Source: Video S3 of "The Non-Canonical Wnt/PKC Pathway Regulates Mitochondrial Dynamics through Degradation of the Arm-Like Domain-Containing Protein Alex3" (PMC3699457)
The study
The authors express Alex3, a mitochondria-targeted protein with Arm-like domains, in cultured human HEK293 cells, and test whether Wnt signalling and its downstream kinases affect Alex3 and the mitochondria.

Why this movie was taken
It is one of four live recordings comparing mitochondria in control cells, cells with Alex3-GFP, cells with Alex3-GFP plus Wnt1, and the latter treated with TPA, a PKC activator. This one is Alex3-GFP plus Wnt1 (DNA ratio 4:1), without TPA, in HEK293T cells filmed about 24 h after transfection at 37°C. Single panel. Green is presumably Alex3-GFP, which the authors use to show mitochondria; the frames carry no label. Confocal microscope, 63x oil objective; a stack of 5 images was taken every 6 s. How the stacks were combined is not stated. The caption gives 7.5 min, which fits 75 frames. No clock or scale bar is visible in the frames supplied.

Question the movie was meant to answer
How are the mitochondria arranged in cells expressing Alex3-GFP and Wnt1, and how much, if at all, do they move or change shape over several minutes?

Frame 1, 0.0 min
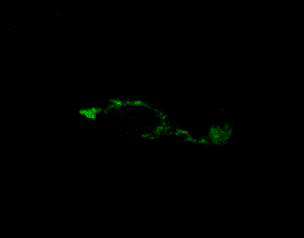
These HEK293T cells carry Alex3-GFP on their mitochondria, so the signal shows where these organelles lie, but only in cells that took up the DNA. Mitochondria normally form tubules that fuse, divide and travel along microtubules, pulled by kinesin and dynein through the Miro/TRAK adaptors. In other work, Alex3 sits on the mitochondrial outer membrane and associates with Miro and TRAK2, and too much of it gathers mitochondria into clumps. Wnt1 is a secreted ligand that could change this through downstream kinases; the movie probes how mitochondria are arranged and how far they move when both proteins are present.

At the start, the mitochondria are distributed unevenly. At one end of the field they are packed into a dense, bright mass, where single organelles can hardly be separated at this compression. From there, short pieces and clusters line up along a narrow arc, probably thin cytoplasm squeezed around a nucleus or between unlabelled neighbours, though no cell outline shows which. At the other end, a broader, dimmer territory holds a looser, grainy network. Clumped and dispersed arrangements therefore coexist, perhaps because cells received different amounts of Alex3 and Wnt1. One frame cannot reveal movement, or what Wnt1 contributes without the companion recordings.

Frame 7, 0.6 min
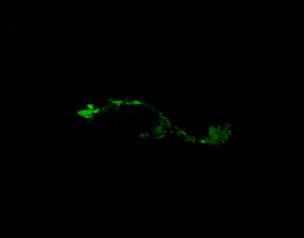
The densely packed mitochondria are not locked in place: over about half a minute a group of them pushes out of the mass as a lobe. It starts as a small bump on the edge facing away from the empty interior of the arc, grows steadily from frame to frame, and by now is joined to the mass by little visible signal, while the mass itself becomes rounder. Such collective movement suggests that the cytoplasm is carrying the mitochondria, perhaps into a bleb or other change in cell shape. Motors pulling a cluster along microtubules could also do it, and with no membrane marker the two cannot be told apart.

Elsewhere, the two bright clusters on the arc hold their positions, while the looser mitochondria at its bend rearrange. A strand beside them shortens to an isolated piece, through fission, retraction or loss of focus. The dim, grainy territory stays dispersed, so local mobility differs within the same field.

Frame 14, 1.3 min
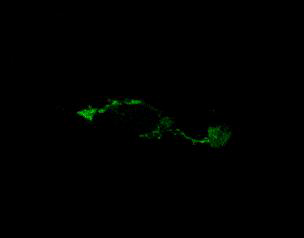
The lobe that had pushed out of the dense mass now loses its mitochondria: over about 40 s its signal falls by four-fifths, with brief recoveries, and it narrows to a faint spike. The spike's tip stays about where the lobe's tip was, while the mass changes from rounded to roughly triangular. Retracting blebs, in other work, shrink back as a reassembled actomyosin cortex contracts over 1–2 min (PMC4632591), so this outer edge should have moved inward. Mitochondria draining back through a narrow process, or leaving the imaged depth, fit better, so a bleb is possible but not favoured over motor transport.

Mitochondria also fill the gap between the mass and the arc, first as a separate clump at about 1.0 min, then as a chain. At the bend, the loose loop is replaced by a rounded, dim cluster, and the grainy territory becomes fuller and rounder, perhaps because the cytoplasm there is swelling or changing shape. Between these two, patchy pieces become a thin, nearly continuous strand, probably aligned within a narrow process; at this resolution, end-to-end contact cannot be told from fusion. The two bright arc clusters remain largely in place.

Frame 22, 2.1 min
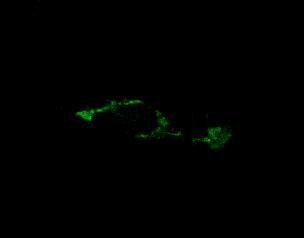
The mitochondrial strand leading to the grainy territory comes apart as its bend-side part shortens back toward the bend. The strand is already broken into short pieces within about 10 s and briefly closes up again. From about 1.8 min its bend-side end recedes step by step, while the territory's stub dims and then brightens again without drawing back, so a gap separates them by now. This weakens the idea of a fused tubule and favours separate mitochondria lined up end to end, although fission is possible. Fission alone would not move the bend-side end: a motor probably pulled that piece, or a thin process is retracting on one side. Signal lost from the imaged depth could exaggerate the gap. The bend-side piece first bunches up, then appears as a bright tip on a fine thread, perhaps a tubule being stretched, or one coming into focus.

The cluster at the bend meanwhile becomes smaller and brighter and tapers along the arc, as if its mitochondria were gathering. The chain joining the dense mass to the arc fills into a band, whereas the mass and the far arc cluster barely move, and no new lobe emerges.

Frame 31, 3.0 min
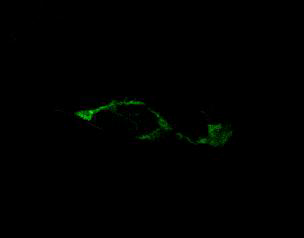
Mitochondria re-bridge the gap that had opened before the grainy territory, with both sides contributing. The bright-tipped piece loses its thread to the bend and bunches up alone by about 2.6 min, while the territory's stub sends faint loops across most of the gap at about 2.5–2.6 min and pulls or fades back. At 2.8 min the piece and the stub are first joined by a dim bridge, which thins, and by now a wavy thread nearly joins the two, its far end curled into a hook. A cytoplasmic path therefore probably persisted, which makes a fully retracted process unlikely. Motors drawing out tubules along microtubules could explain these changes within tens of seconds, from either side, although focus shifts could contribute, and fusion cannot be shown.

The bend cluster stretches into a tapering tail along the arc, while the strand below it loosens into grains. The band beside the dense mass becomes thinner and more continuous, yet the mass stays put: clumped mitochondria remain anchored or crowded while their sparse neighbours remodel.

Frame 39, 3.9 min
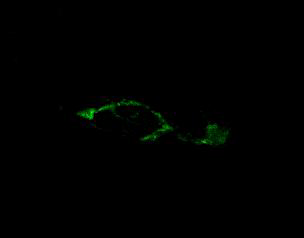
The newly formed bridge to the grainy territory does not last: its thread is gone one or two frames later. The hooked piece then fades nearly in place by about 3.5 min, and faint fragments return there by 3.9 min. Fading and return without clear travel suggest that mitochondria are drifting through the imaged depth, so the thread need not have been drawn out by motors. The territory itself loses about an eighth of its signal, although its brightest mitochondria do not dim, which fits part of it leaving that depth. Its stub persists and lengthens modestly toward the gap.

Mitochondria along the arc redistribute more gradually. The rounded bend cluster narrows into its tail, which joins the far arc cluster by about 3.4 min and later looks beaded. The loose strand below the bend meanwhile compacts into a slim rod meeting the bend at a sharp angle. Together they line an oval space with only sparse signal inside, strengthening the idea of a nucleus with mitochondria confined to its rim. The dense mass stays put, although its connection to the band thins, consistent with mitochondria shifting locally around an anchored clump.

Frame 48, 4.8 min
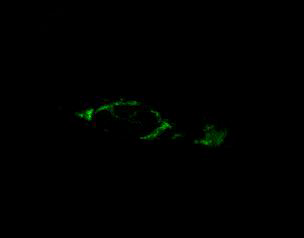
The dense mass stays where it is, but its mitochondria redistribute. Its thinning link to the band refills between about 4.1 and 4.3 min, then opens from 4.5 min. Meanwhile the triangular mass resolves into a compact bar facing the oval space and a small clump on the outer side, with dimmer signal between them. "Anchored" therefore describes the clump's position rather than its individual organelles.

Around 4.7 min, the arc also loses the weak pieces joining its far cluster to the tail, and the upper part of the grainy territory thins. Such near-simultaneous losses could reflect a shared shift in cell height or focus, making fission a weak explanation. Bleaching alone would not spare the bend and its rod, which stay bright while the rod fills in more evenly.

Beyond the bend, a short mitochondrial piece reappears after almost vanishing, yet does not re-bridge the gap. This again fits movement through the imaged depth, though transport from the bend remains possible.

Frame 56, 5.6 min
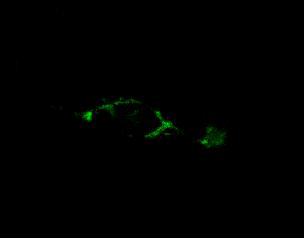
Mitochondria along the arc reconnect at the bend, which becomes a three-way junction and brightens by about half. The short tail segment, separated from the bend by weak signal at 4.8 min, joins it by about 5.1 min and thickens over the next frame or two while its thin outer end fades. Mitochondria may be gathering toward the bend, where microtubules could converge, but the tail brightens nearly in place, so entry into the imaged depth is also possible. From about 5.3 min the bend also sends a fine thread toward the gap, probably a tubule being drawn out, and the rod's free end draws slightly toward the bend.

Elsewhere, the dense mass loses most of its outer clump and keeps a compact block, while the far arc cluster thins into a strand. The territory's upper part refills until about 5.3 min and then dims again, to slightly below its 4.8 min level, as the stub shortens: mitochondria there come and go, probably through the imaged depth. The loose piece beyond the bend flickers and reappears closer to it, but may not be the same mitochondrion.

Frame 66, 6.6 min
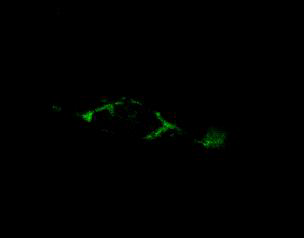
The three-way mitochondrial junction at the bend persists for another minute, but its contents keep redistributing. Its compact centre loosens and by 6.6 min extends toward the gap, while the arm along the arc thins around 6.1–6.5 min and then partly refills. Mitochondria are probably shifting along a stable cytoplasmic path, perhaps on microtubules; the gathering suggested in the last note did not continue.

Near the dense mass, the band faintly refills its link by about 6.1 min and thins there again by 6.5 min, while the compact block tapers into a wedge, so the clump exchanges shape with its surroundings while staying put. On its outer side, beyond a dark gap, a new short mitochondrial piece brightens steadily from about 6.2 min, nearly in place, so it probably enters the imaged depth in a thin extension of the cell or in a neighbour. Farther along, the thin arc strand breaks up, with a clear gap from 6.4 min. Separation of end-to-end mitochondria, fission or loss of focus could explain this.

The grainy territory loses its upper projection, while its stub reaches slightly toward the gap without bridging it. Faint curved mitochondria inside the oval space keep changing shape but persist, probably lying above or below the presumed nucleus.

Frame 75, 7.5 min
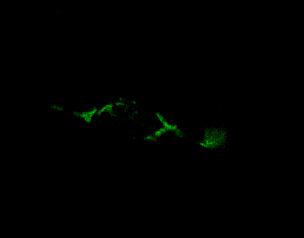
The dense mass now remodels at its edge instead of moving as a whole. By 6.9 min it extends a tapered arm that touches the band, and from 7.1 min a narrow gap separates them while the arm remains. The mitochondria at this contact were therefore probably separate or only briefly joined. Motors or cytoplasmic flow could have drawn the arm out. The short piece beyond the mass brightens further until about 7.2 min and stays in place.

At the three-way junction, the rod thins where it meets the bend at about 6.9–7.1 min, refills there by 7.3 min, and then narrows near its outer tip, which is nearly detached by 7.5 min. Such shifting necks fit end-to-end mitochondria sliding or moving in depth, although fission could explain the last one. On the gap-facing side a dim cluster roughly doubles its signal, and the territory's base brightens by about a fifth by 7.2 min, but the gap stays open. A faint thread opposite the arc, visible intermittently until 7.1 min, fits mitochondria skirting a nucleus.

Over 7.5 min, these mitochondria remained in their main territories while remodelling locally, so Alex3-GFP with Wnt1 does not freeze them. Wnt1's contribution still requires comparison with the companion movies.

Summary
Mitochondria carrying Alex3-GFP keep rearranging inside these HEK293T cells while their main territories stay in place. Elsewhere, motors attached through Miro/TRAK move mitochondria along microtubules, and Alex3 associates with that machinery and gathers mitochondria in HEK293 cells (PMC4776218); the machinery is not labelled here.

At 0 min, mitochondria form a dense mass, a broken arc and a dim, grainy territory. By 0.6 min the mass pushes out a lobe, which fades nearly in place to a faint spike by 1.3 min. A strand leading to the territory becomes nearly continuous by 1.3 min, separates by 2.1 min, nearly re-forms at 2.8–3.0 min and is lost soon after, so its mitochondria were probably lined up rather than stably fused. From 3.9 to 5.6 min, mitochondria at the bend, initially loose, form compact rods meeting at a three-way junction, which persists to 7.5 min with shifting necks along one rod. The far arc thins gradually and breaks up from about 6.4 min, while a new piece brightens beyond the dense mass. Changing depth could explain some appearances and losses, and neither fusion nor fission is established.

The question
The movie answers it for one field. Mitochondria show mixed arrangements: a dense clump, aligned pieces and strands, and a dispersed, grainy territory, all present at 0 min and still recognisable at 7.5 min. They remodel over tens of seconds to minutes and are not frozen, although I saw no sustained long-distance transport. Speeds cannot be given without a scale or tracking, and focus changes can mimic movement.

The companion movies give context. In the control, mitochondria carrying a different marker form strands and rims around oval spaces and change most. With Alex3-GFP alone, and with Alex3-GFP, Wnt1 and TPA, the brightest signal is a compact mass that changes least. After about a minute, fine mitochondrial patterns correlate with their earlier selves at about 0.35 in the control, 0.60 here, 0.73 with TPA and 0.79 with Alex3-GFP alone. The Wnt1 field is thus intermediate in movement and has control-like rims and strands. This is compatible with Wnt1 loosening Alex3-driven clumping, but each condition is one field, expression levels differ, and a crowded cell hides movement, so the movies do not establish it.

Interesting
1. The dense mass extends a lobe within about half a minute, and the lobe then fades with its tip nearly fixed. This could be cytoplasm pushed into a bleb or process from which mitochondria then drain or sink, but it does not look like plain bleb retraction. Moderately sure of the outgrowth, unsure of the cause. A membrane marker, a deeper stack and blebbistatin, which blocks myosin II, would test it.

2. Mitochondria at the bend change from a loose, grainy group at 0–1.3 min into compact rods by 5.6 min. The signal of the bend and rod roughly doubles by about 6 min, while the far arc loses about two-thirds over the movie. Total signal hardly changes, so general bleaching is not the cause. This could be redistribution along microtubules toward a convergence point, or a tilt of the cell through the imaged depth. I am fairly sure of the compaction, but not of transport: the losses and gains do not show the same organelles travelling. Photoactivating one patch, with tubulin labelled and a full-depth stack, would test it.

3. The strand near the territory repeatedly closes and opens along a similar path. Mitochondria may use a persistent narrow process without fusing. Low to moderate confidence, because focus could drift. A cytoplasmic marker would reveal the process, and matrix photoactivatable GFP would show whether contents mix. A separate mitochondrial marker would check that Alex3-GFP shows every mitochondrion.

